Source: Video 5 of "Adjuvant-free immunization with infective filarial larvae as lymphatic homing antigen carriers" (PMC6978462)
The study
The authors chemically label live infective third-stage (L3) larvae of the parasitic filarial nematode Litomosoides sigmodontis with dyes or a foreign protein (ovalbumin), put them into mouse skin, follow them by fluorescence imaging, and test whether they can be used as antigen carriers for immunization.

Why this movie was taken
It is part of the basic description of fluorescently labelled larvae in living skin, as a long recording. Larvae carry the amine-reactive rhodamine dye TRITC (red). Vessels and nerves of the live tissue are stained for collagen (green; the methods describe an anti-collagen IV antibody). In the paper's live imaging, the ear of an anaesthetised mouse is surgically opened to expose the dorsal dermis, larvae are injected intradermally or laid on the exposed dermis (which was done here is not stated), and a fluorescence stereomicroscope takes an image every 30 s. Single panel. The printed clock runs from 21:22:32 to 04:24:56 the next day, about 7 h. Scale bar 250 µm.

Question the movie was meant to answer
How do TRITC-labelled larvae behave in living skin during hours of fluorescence imaging, and does the imaging affect them?

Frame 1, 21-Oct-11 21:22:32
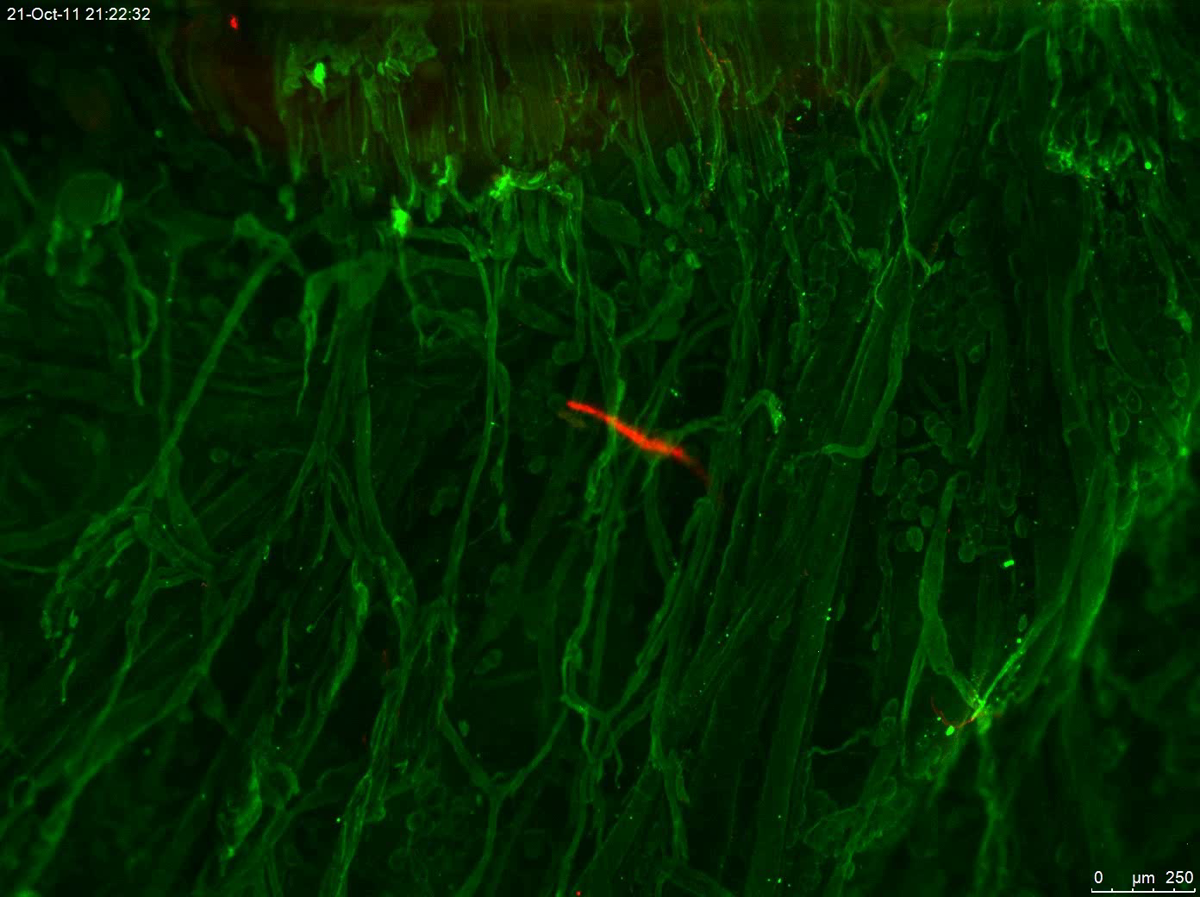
The system is a parasite inside its host's skin: an infective L3 of *Litomosoides sigmodontis* in the opened dermis of a mouse ear. In natural infections a blood-feeding mite delivers L3 into skin, and they leave it through lymphatics toward the pleural cavity. A nematode moves by contracting longitudinal muscles against its pressurised body and elastic cuticle, so it needs something to push on, here the matrix, vessels and nerves. TRITC bonds covalently to amines; the authors describe it as staining intestine and internal structures as well as cuticle, and it does not report viability. Anti-collagen IV outlines basement membranes: branching vessels, straighter bundles that are probably nerves, and rounded profiles that are probably fat cells.

At the start one larva is obvious, lying obliquely across the vessels and gently bent rather than coiled. Only a little over 300 µm of it is sharp, and about 420 µm can be followed before it blurs out. L3 measure about 750–800 µm (PMC5438187), so the rest probably dips deeper. Its sharp near end points at a small rounded collagen IV-outlined profile roughly 30 µm across. A single frame cannot show whether the larva is active. The test is whether it keeps bending and travelling through about 7 h of repeated excitation, which could harm it through light-driven dye chemistry.

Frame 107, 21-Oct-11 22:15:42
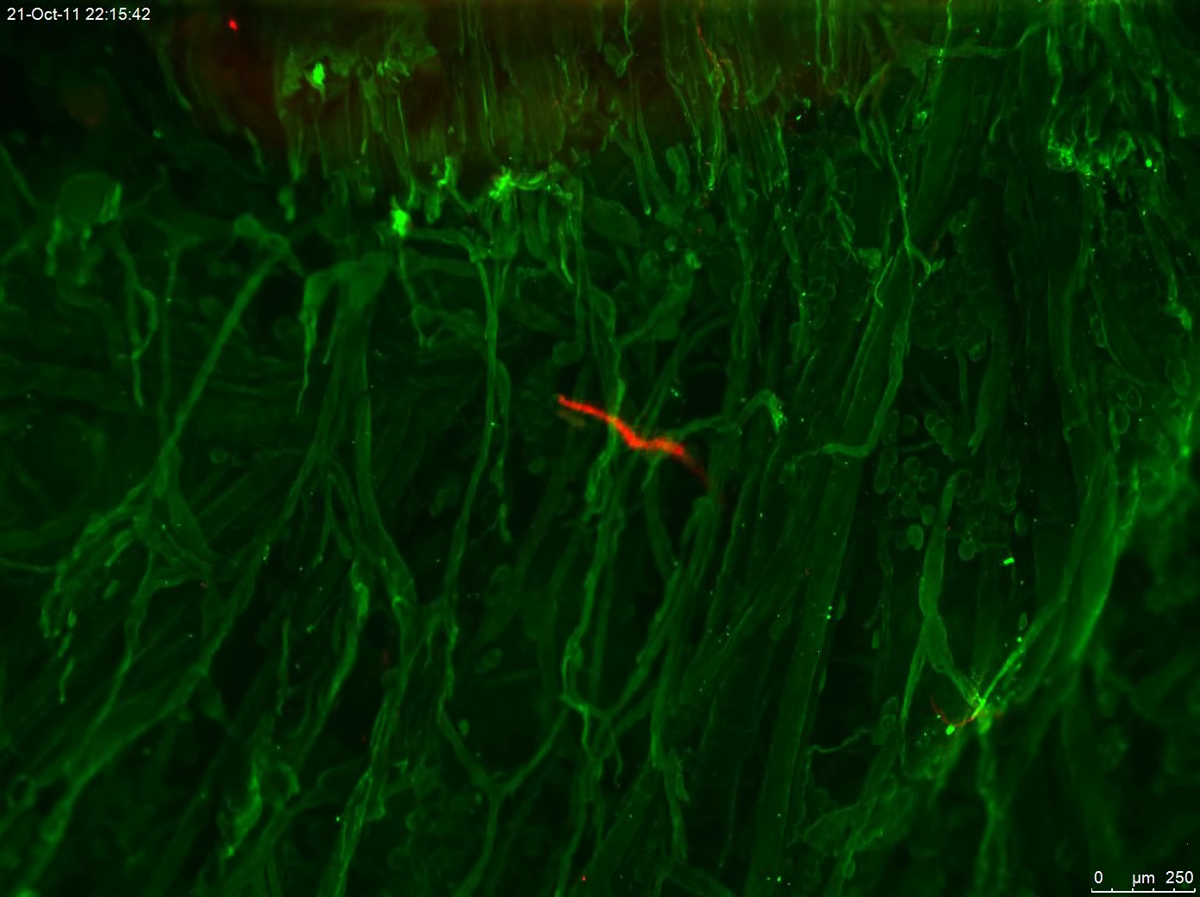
The larva is active from the first quarter of an hour, bending and sliding along its own axis while its near end creeps forward. It pulls that end back about 25 µm at 21:33, kinks beside the vessel it crosses at 21:38 and is straight again by 21:42; weaker bends, at different places along the body, come and go until a shallow S forms at 22:15. Many of these postures last no more than a minute. The vessels and nerves hold their positions, so tissue drift does not explain the changes. The larva is probably contracting longitudinal muscle unequally on opposite sides and pushing against the surrounding matrix.

Between withdrawals the near end holds its starting place until about 21:43, then rests about 10 µm further out by 22:05 and roughly 20 µm out at 22:15, approaching the rounded profile in front of it. This resembles the probing reported for L3 in ear dermis, where short forward and backward movements fill the time between rapid bursts (PMC6603047). No burst occurs here, and the body still lies across the same vessels. Matrix or the deeper part may be holding it. The TRITC label remains strong.

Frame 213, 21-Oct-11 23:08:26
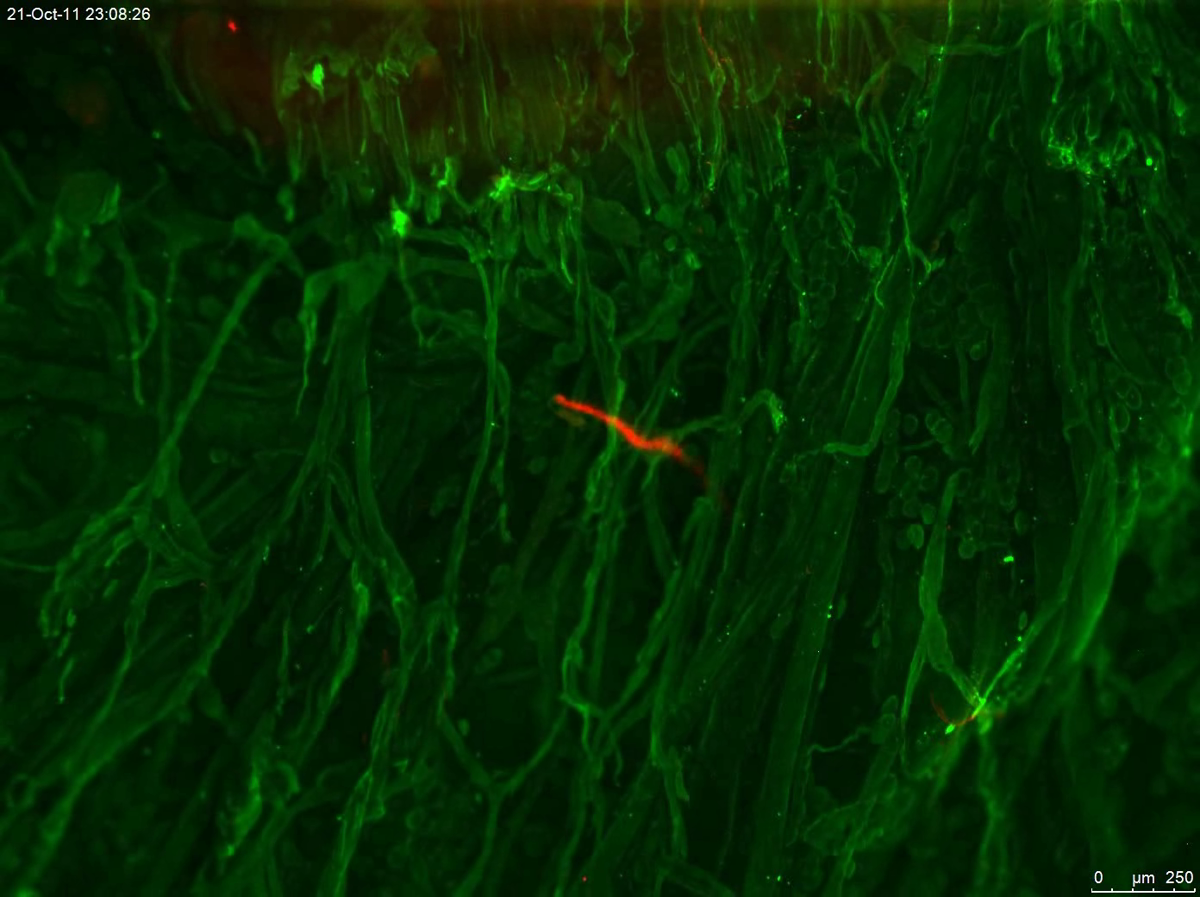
The larva gains its clearest ground here: its near end pushes outward by roughly another 10–15 µm and, by about 22:50, reaches into the rounded collagen IV-outlined profile ahead of it. It does this in pokes. The end fills the profile, pulls back 20–28 µm at 22:43, 22:52, 22:54 and 23:01, leaving the outline empty, and usually returns within a minute or two. The outline could be a fat cell's basement membrane or a small pocket in the matrix; collagen IV alone cannot tell.

Behind the end, the mid-body folds and straightens from minute to minute. Deep bends appear at 22:26, 22:35, 22:53, 22:56 and 22:59, and at 22:44 and 23:05 the body bows slightly the opposite way. Repeated reversal with steady vessels is hard to explain by a passive pull or elastic recoil, so longitudinal muscle is most likely working. This is short-range probing rather than migration, because the body still crosses the same vessels. After about 1 h 45 min of imaging, neither movement nor TRITC label has declined.

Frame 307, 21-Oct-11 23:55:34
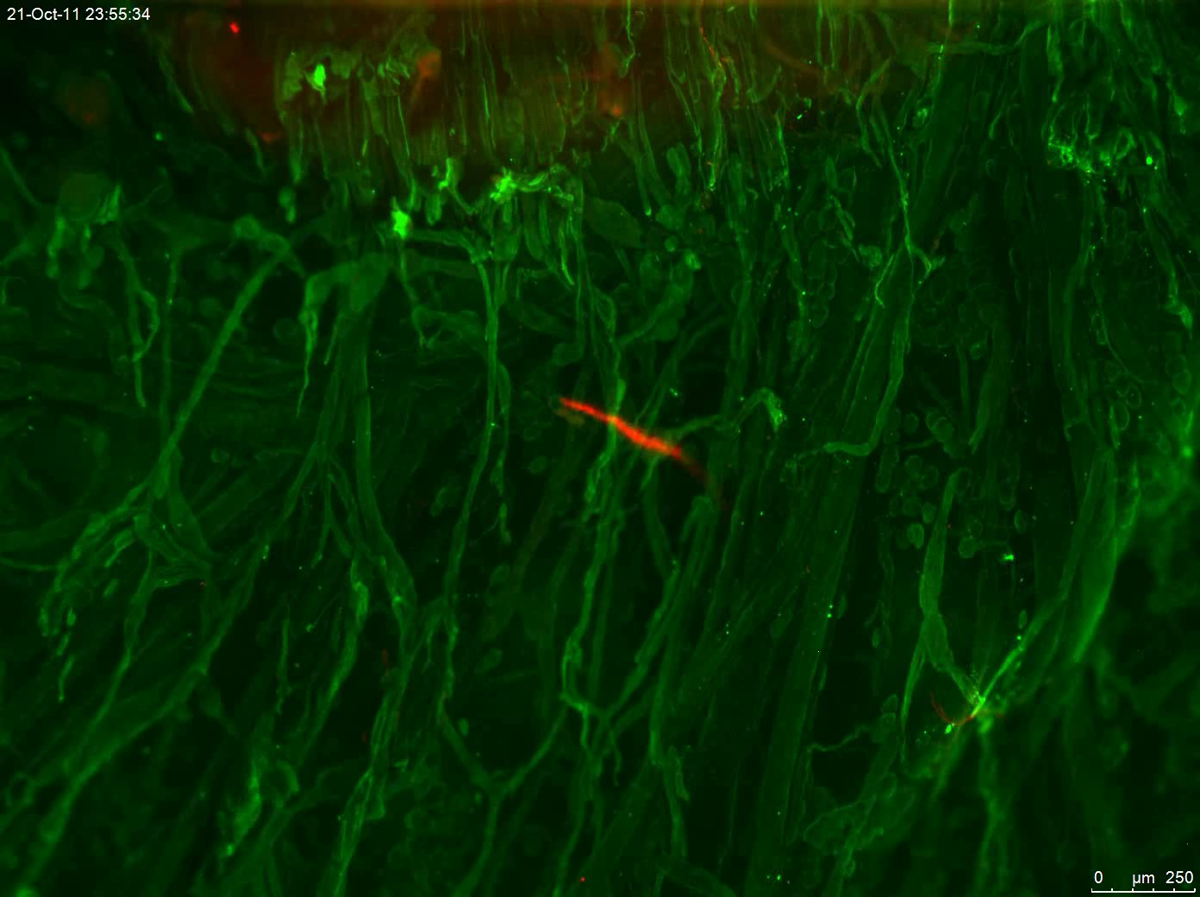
The larva keeps probing the same spot: its near end now rests inside the rounded profile and is withdrawn for about a minute at a time. It pulls back roughly 25–30 µm at 23:20, 23:24, 23:42 and 23:55, less at 23:32, and refills the profile within a minute or two, with almost no further advance of its resting position. The outline may be acting as a stop.

Deep mid-body bends form at 23:14, 23:23–23:27, 23:40 and 23:49. Most occur while the end is held forward, which suggests thrust from the deeper part buckling the body between two restraints. At 23:24, though, the body is sharply bent with its end withdrawn, so muscle can also fold it without that stop. Bending and release are as strong as before after 2.5 h of imaging.

Separately, patches in the TRITC channel at the out-of-focus tissue margin, which have been brightening slowly, now resolve into a few spots and faint lines. They could be other larvae, released dye or autofluorescence; they stay in place, which argues against crawling.

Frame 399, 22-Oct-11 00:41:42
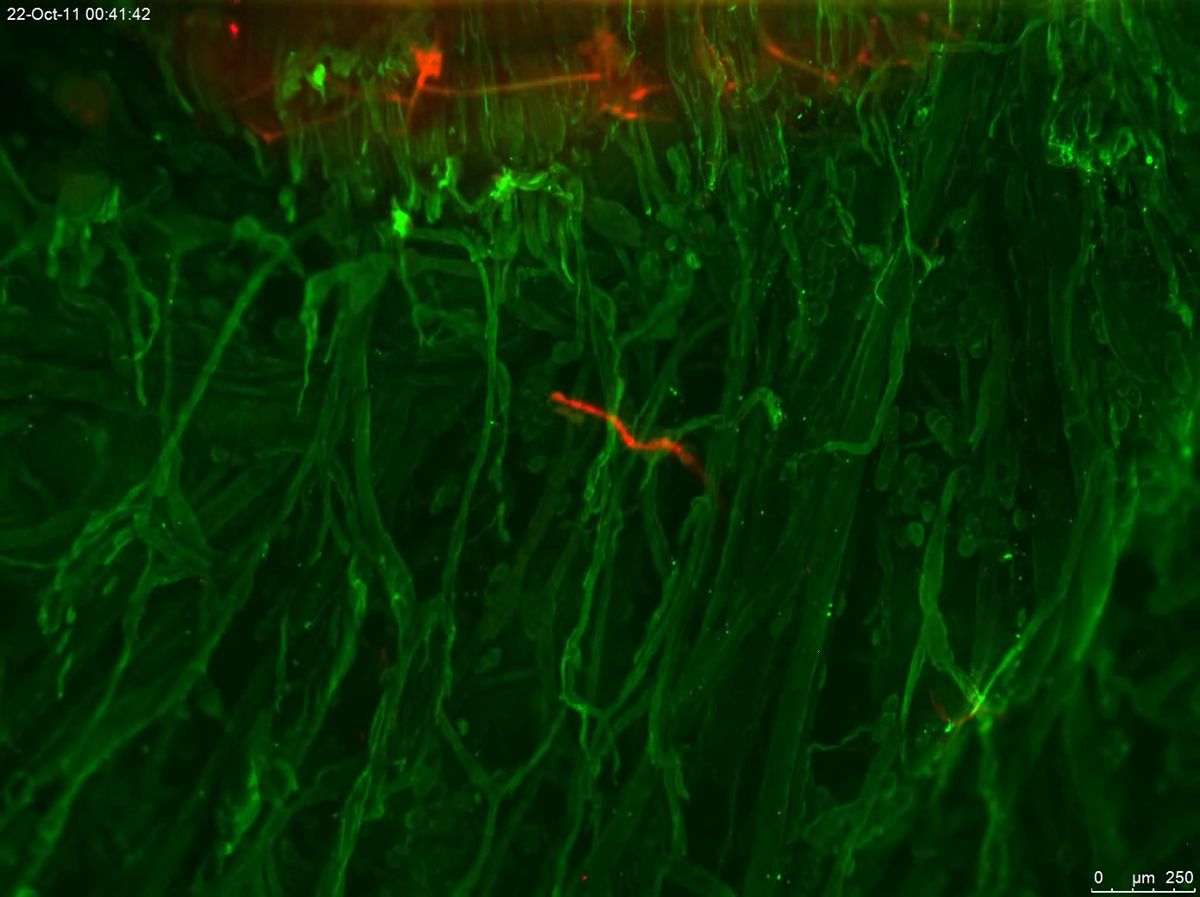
The larva bends more strongly than in any earlier interval, with no sign of fatigue after 3 h 20 min of imaging. Its mid-body folds about 25–33 µm out of line at 00:00, 00:04, 00:12 and 00:26, then almost every second minute from 00:31 to 00:41, straightening in between; at 00:07 and 00:27 it bows slightly the other way. Its near end stays pressed in the rounded profile except for short withdrawals at 00:27 and 00:34, the second about 23 µm and already undone by 00:35. Bending thus mostly happens with the end held forward, as if the body buckles while the deeper part pushes; longitudinal muscle must supply that force. The larva still crosses the same vessels and does not migrate.

The TRITC-channel structures at the margin brighten steeply between about 00:35 and 00:45 and become several fixed lines meeting at nodes, one about 0.4 mm long. Because they brighten together in place and join into a net, crawling larvae are now unlikely. Dye or autofluorescence in fibres or creases at the tissue edge fits better. The deeper part of the larva also comes into clearer view around this time, so a tissue or focus shift may contribute.

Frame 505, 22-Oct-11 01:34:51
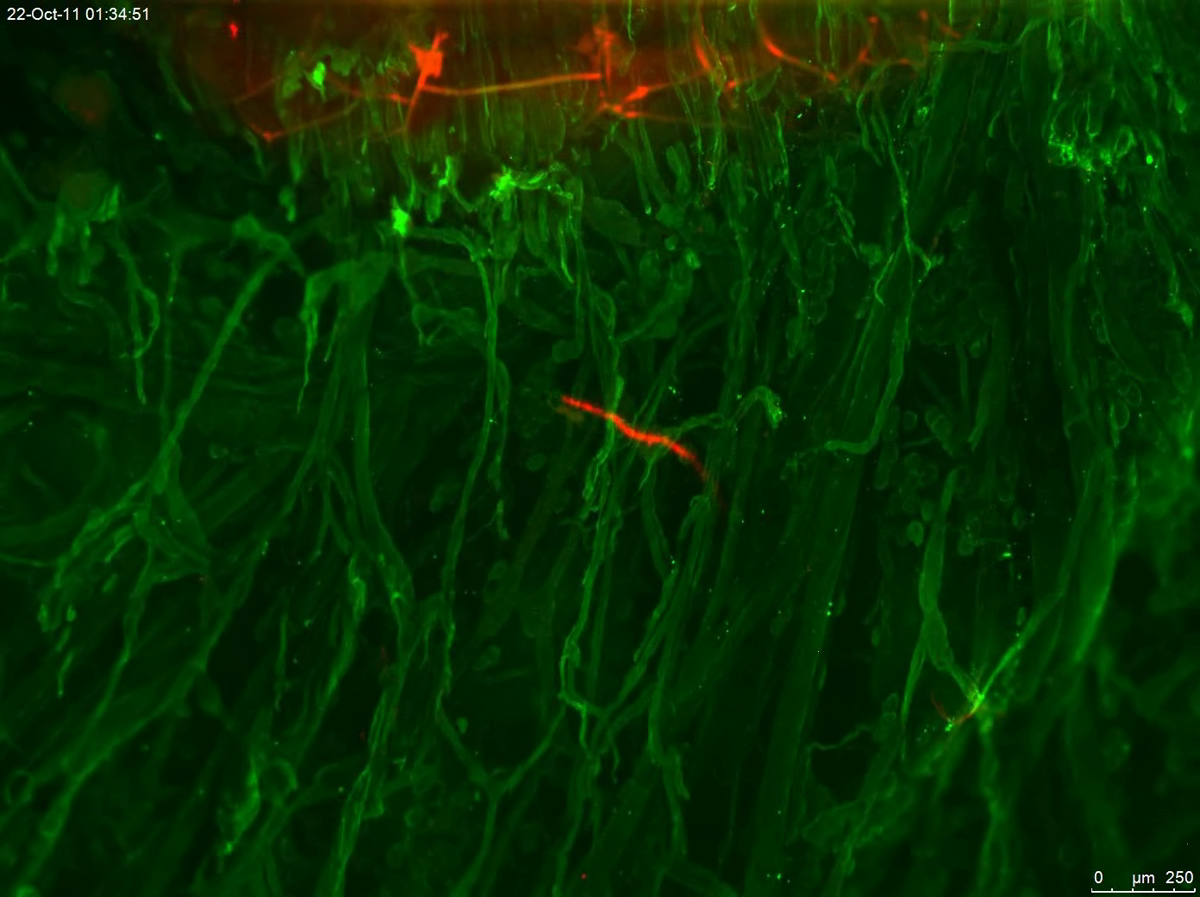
The larva keeps folding deeply while its near end rests in the rounded profile, so its body-wall muscle is probably still working after about 4 h 10 min of imaging. Bends of about 30 µm appear at 00:45, 00:52, 01:10 and 01:21–01:22, nearly as deep as the strongest earlier ones, and many vanish within a minute or two. The end hardly moves until small withdrawals at 01:17 and 01:19, then pulls back about 28 µm at 01:34. The larva probes without advancing, as if it were stopped in front and held behind.

The rhythm is changing, however. The body now alters its shape less from minute to minute than in the previous interval, and the bowing to the opposite side no longer appears. This could be an early decline, a quieter spell or a tighter hold by the tissue; the deep bends argue against weakness as such.

The TRITC-channel structures at the margin brighten more slowly and keep their shape, which further favours dyed or autofluorescent fibres or creases over larvae. The vessels near the larva shift a few micrometres together around 01:00, so the tissue is settling slightly.

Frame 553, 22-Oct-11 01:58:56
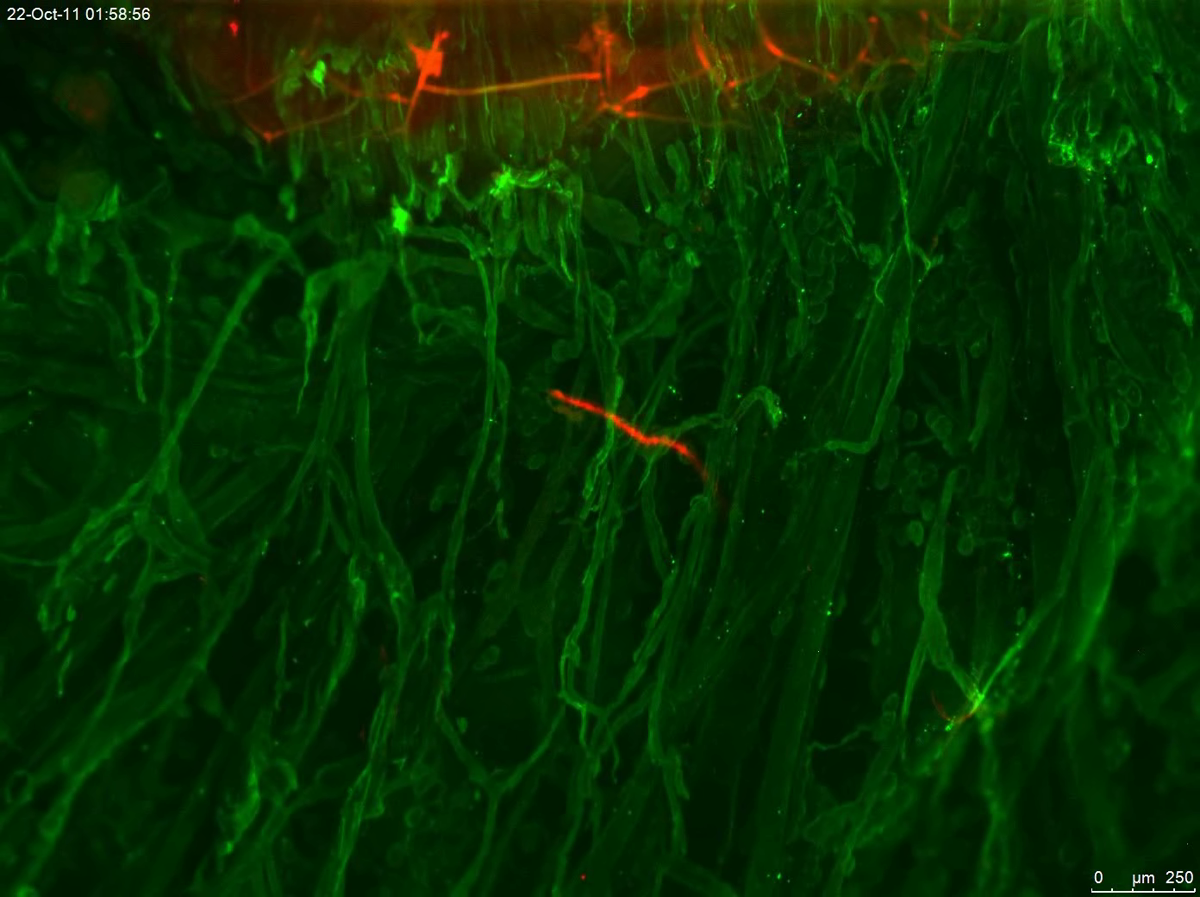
The larva pushes its near end back into the rounded profile within about two minutes of its last withdrawal and goes on flexing, but more gently. The end regains about 28 µm by 01:36, which restores its former resting place rather than winning new ground, and it leaves only once more, by about 17 µm at 01:51. The mid-body bends at 01:37 and 01:39, again around 01:45 and 01:48, and at 01:54, reaching about 20–24 µm compared with 30 µm in the previous interval, with straighter postures between. Longitudinal muscle is therefore still probably active.

Typical minute-to-minute change in body shape is now about half of what it was between 23:55 and 00:41, while the surrounding vessels are as still as before. Fatigue, light damage, cooling or a tighter hold by matrix could each do this, and the movie does not separate them. At about 4 h 36 min the TRITC label shows no obvious loss. The structures at the margin stay fixed.

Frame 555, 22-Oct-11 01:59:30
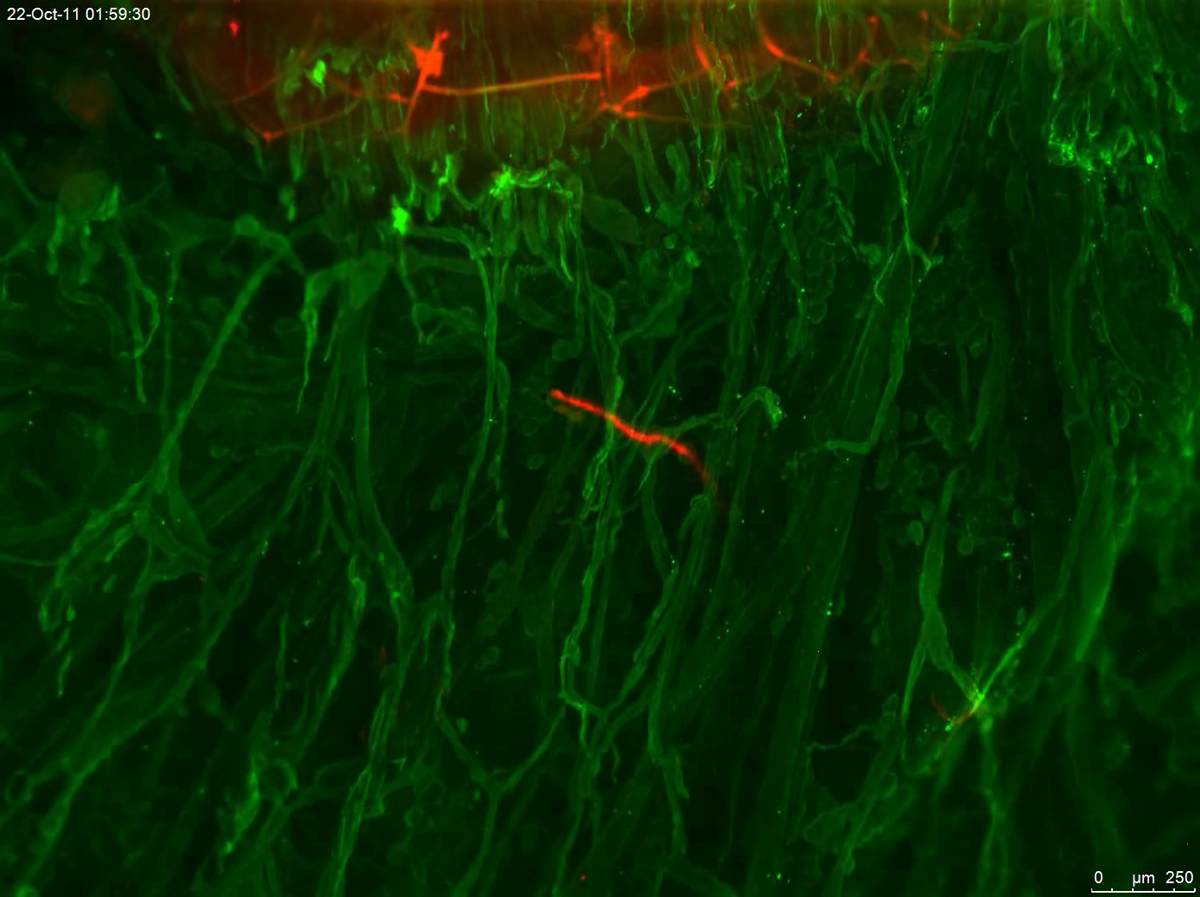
The larva reshapes its mid-body slightly over this roughly 30 s step while its near end stays pressed in the rounded profile. The bend keeps about the same depth, but its two flanks move some 4–5 µm in opposite directions, so the fold travels toward the near end rather than simply relaxing. That is a little more than the typical one-minute change in the preceding interval, so the larva is not paused.

A fold that shifts along the body while the vessels and the near end stay put suggests that muscle activity is being redistributed along the body wall, although a change in push from the deeper part could also move it. One pair of frames cannot separate these. The TRITC label on the body is unchanged.

